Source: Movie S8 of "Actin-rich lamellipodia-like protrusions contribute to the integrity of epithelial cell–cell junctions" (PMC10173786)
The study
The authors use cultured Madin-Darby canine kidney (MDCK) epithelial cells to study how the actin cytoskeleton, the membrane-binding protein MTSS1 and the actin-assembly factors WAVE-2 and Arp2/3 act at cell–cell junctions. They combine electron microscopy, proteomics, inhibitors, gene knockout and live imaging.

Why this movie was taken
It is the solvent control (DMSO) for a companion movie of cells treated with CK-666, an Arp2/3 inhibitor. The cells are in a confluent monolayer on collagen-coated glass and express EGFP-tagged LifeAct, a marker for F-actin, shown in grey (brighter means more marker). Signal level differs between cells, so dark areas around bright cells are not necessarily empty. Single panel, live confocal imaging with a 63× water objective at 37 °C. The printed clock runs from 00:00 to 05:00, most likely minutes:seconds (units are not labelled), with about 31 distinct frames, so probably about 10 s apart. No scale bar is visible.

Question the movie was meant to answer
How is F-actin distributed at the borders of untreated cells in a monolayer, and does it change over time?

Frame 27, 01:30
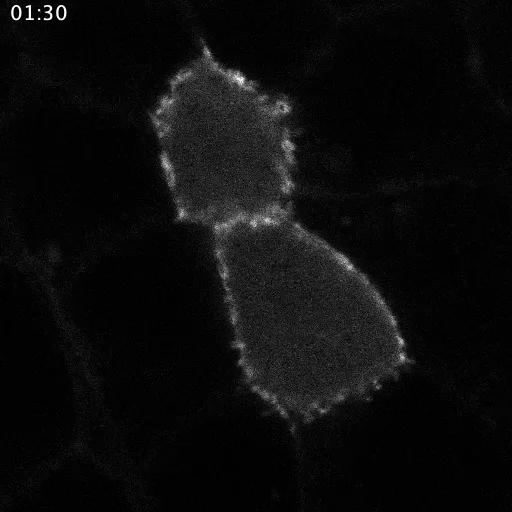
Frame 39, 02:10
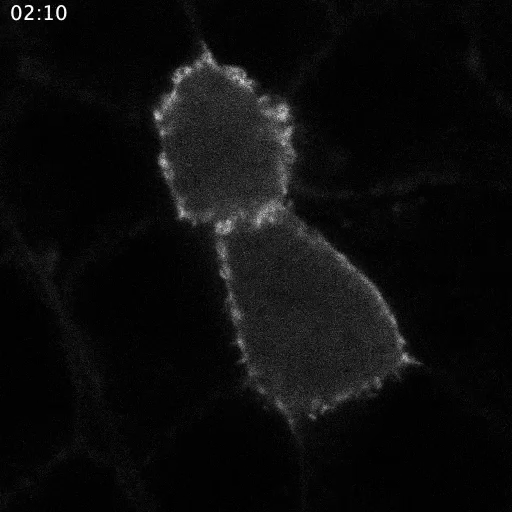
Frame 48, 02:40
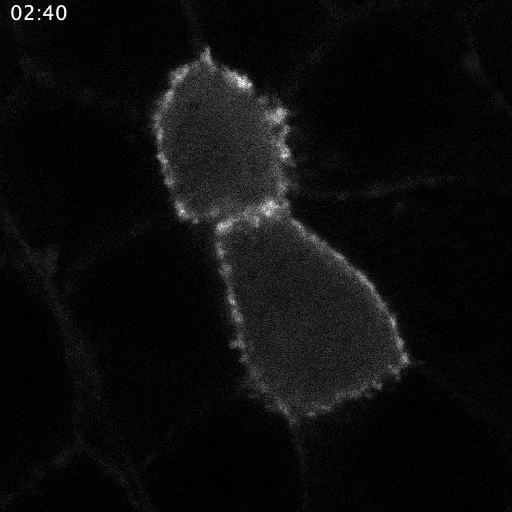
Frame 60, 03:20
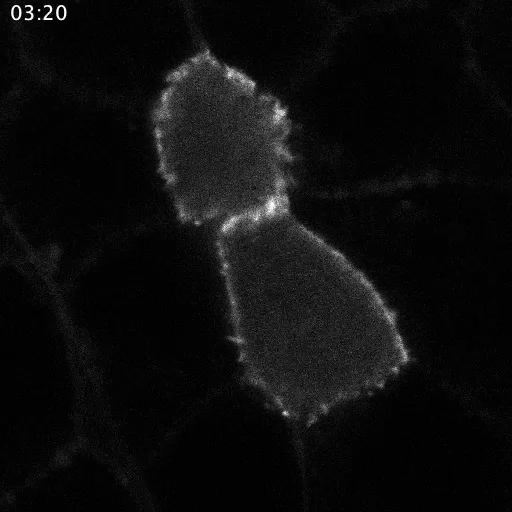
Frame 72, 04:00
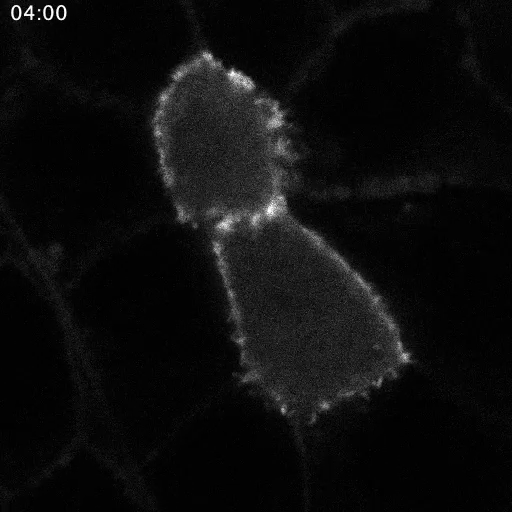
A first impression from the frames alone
The fringe appears as the flank recedes, so some spikes may be tethers left behind rather than new protrusions. Seen: from about 01:00 to 05:00 the solid, haze-filled edge of this flank moves inward by very roughly a tenth or more of the cell's width, while the opposite flank stays close to its starting position. The spiky fringe becomes prominent during this retreat (02:40 onward), and several tips, including the hooked spike at 03:40, reach about where the smooth edge lay earlier. Inference: the membrane may stay pinned to the neighbour at adhesive points while the cortex between them withdraws, leaving tethers or interdigitated fingers. The notes read these spikes as outward pushing by branched actin. The two readings assign different roles to Arp2/3, so this affects how the CK-666 comparison is interpreted. Slow focus drift across a sloping wall could mimic the retreat.

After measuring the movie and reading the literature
Border spike grows as actin line recedes
Along one border of one kidney cell the bright actin line moves inward by about a micrometre while a spiky fringe appears; the one spike followed closely both pushed outward and, in between, held its tip while the line beside it receded, and slow focus change may explain part of the inward shift.

What cannot be tested comes first. The movie is one focal plane with one actin marker. It has no neighbour label, cadherin or depth, so neither a pinned tip nor a true withdrawal of the wall can be shown. All that follows concerns one flank of one cell.

The first reader's description is largely right. The bright cortical line moves in by up to 17 pixels, about 12% of cell width, starting at time zero and partly reversing after about 210 s. A rough fringe appears on this flank and not on the opposite one.

The hooked spike was followed as a whole structure, 1 of 1. Its tip first moved inward with the border, to 7 pixels inside the early outline at 90 s. It advanced to that outline by 120 s, dipped, then advanced 10 pixels from 190 to 230 s, ending 5 pixels outside, and withdrew by 250 s. The overshoot holds at three thresholds but is only about twice the frame-to-frame scatter. My earlier figure of 18 pixels came from a single image row into which the hook swings, and is withdrawn. Of 13 fast row-wise advances, 6 end at least 3 pixels beyond the early outline, and only 2 of these lie in clean rows.

Part of the evidence favours the reader. At rows 157-160 the same spike kept its tip within 7 pixels from 120 to 240 s while the cortical line beside it receded by 8-11 pixels. So some of its length may come from the base moving back. It was not a strand left from the first outline, because the tip had already moved in and come out again. My earlier claim that no tip was stationary is withdrawn: that test fails on the quiet flank as well.

Focus drift probably contributes. Neighbour borders brighten while the bright cells' haze is constant, and another wall shifts over the same minutes. But frame-to-frame changes do not agree, and one border brightens most while the line is rebounding. In the CK-666 movie two cells stay mostly smooth, but with no cortical line they cannot test retreat. Movie S5 gives only a weak resemblance.

The paper reports protrusions in this movie as active and Arp2/3-dependent, with kymographs through the top vertex and along the shared border, not this flank. Fig. 1E adds a still of another pair. Contraction-linked protrusion is known at fly junctions lacking Pak3. I favour active growth, about 60%, with held tips as a possible contributor.

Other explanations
1) Tips held while the cortex recedes (finder). About 20% as the main origin, higher (about 40%) as a contributor to spike length. For: rows 157-160 hold 299-306 px for 120 s as the ridge beside them recedes; late envelope near the early outline on rows 168-186. Against: by 90 s the envelope had itself moved in, so the spike was not simply left from the early edge; the tip later moved +10 px and back.
2) Focus drift across a tilted wall or sheet makes both retreat and fringe, about 20%. For: other borders brighten and another wall shifts. Against: spike out and back within 60 s; no fringe on the opposite flank. A sheet sliding through one plane remains possible.
3) Real contraction triggering protrusion, about 20%, compatible with active growth. For: order in time. Against: n=1 flank, confounded, no myosin label.
4) Whole-cell translation: 4-5 px only, insufficient alone.
5) Bleaching or gain: haze constant, rejected.

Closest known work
Nearest for the kept reading: PMC10173786 (source, passages and figures opened): the same movie, same protrusions, read as active. Left as new: only the unexplained retreat beside the fringe on 1 flank, and one spike that held its tip as the line beside it receded.
PMC9209458 (Pak3, Drosophila; passages opened): contraction-dependent, WAVE-complex-dependent (Arp2/3-type) protrusions at shortening junctions; nearest for retreat then protrusion; differs in organism, Pak3 loss and shortening along the junction.
PMC5738342 (JAIL, endothelium; passages opened): Arp2/3 lamellipodia overlap the neighbour and retract while cadherin plaques cluster; different cell type.
PMC8437435 (passages opened): one-sided Rac1/Arp3 endothelial protrusions.
PMC10214399 (MDCK interdigitation; only Methods passages seen): not LifeAct spikes.
PMC6119192: abstract opening only.
Source refs 25 and 26 (microspikes) seen only through the source paper.

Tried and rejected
1) Row-wise 18 px advance as proof of outward growth: withdrawn after whole-structure tracking gave 10 px.
2) 'No row stays within 3 px of its start' as evidence against tethers: withdrawn; the quiet opposite flank also passes in only 2 of 27 rows, so the test does not discriminate.
3) 'Held tip for about a minute': wrong; about 120 s.
4) Row-wise half-haze edge: contaminated by the neighbour bar near row 190 and the shared border.
5) Radial ridge in CK-666: no cortical ridge to follow; roughness mostly 0.5-1.2 px over 3 arcs of 2 cells, with outliers 2.05 and 2.82 on the dim cell.
6) Phase correlation: driven by brightness changes. 
7) Frame-difference drift test: inconclusive.
On the opposite flank the structure-level tip also creeps out by up to 3 px, which sets a noise floor close to the overshoot.

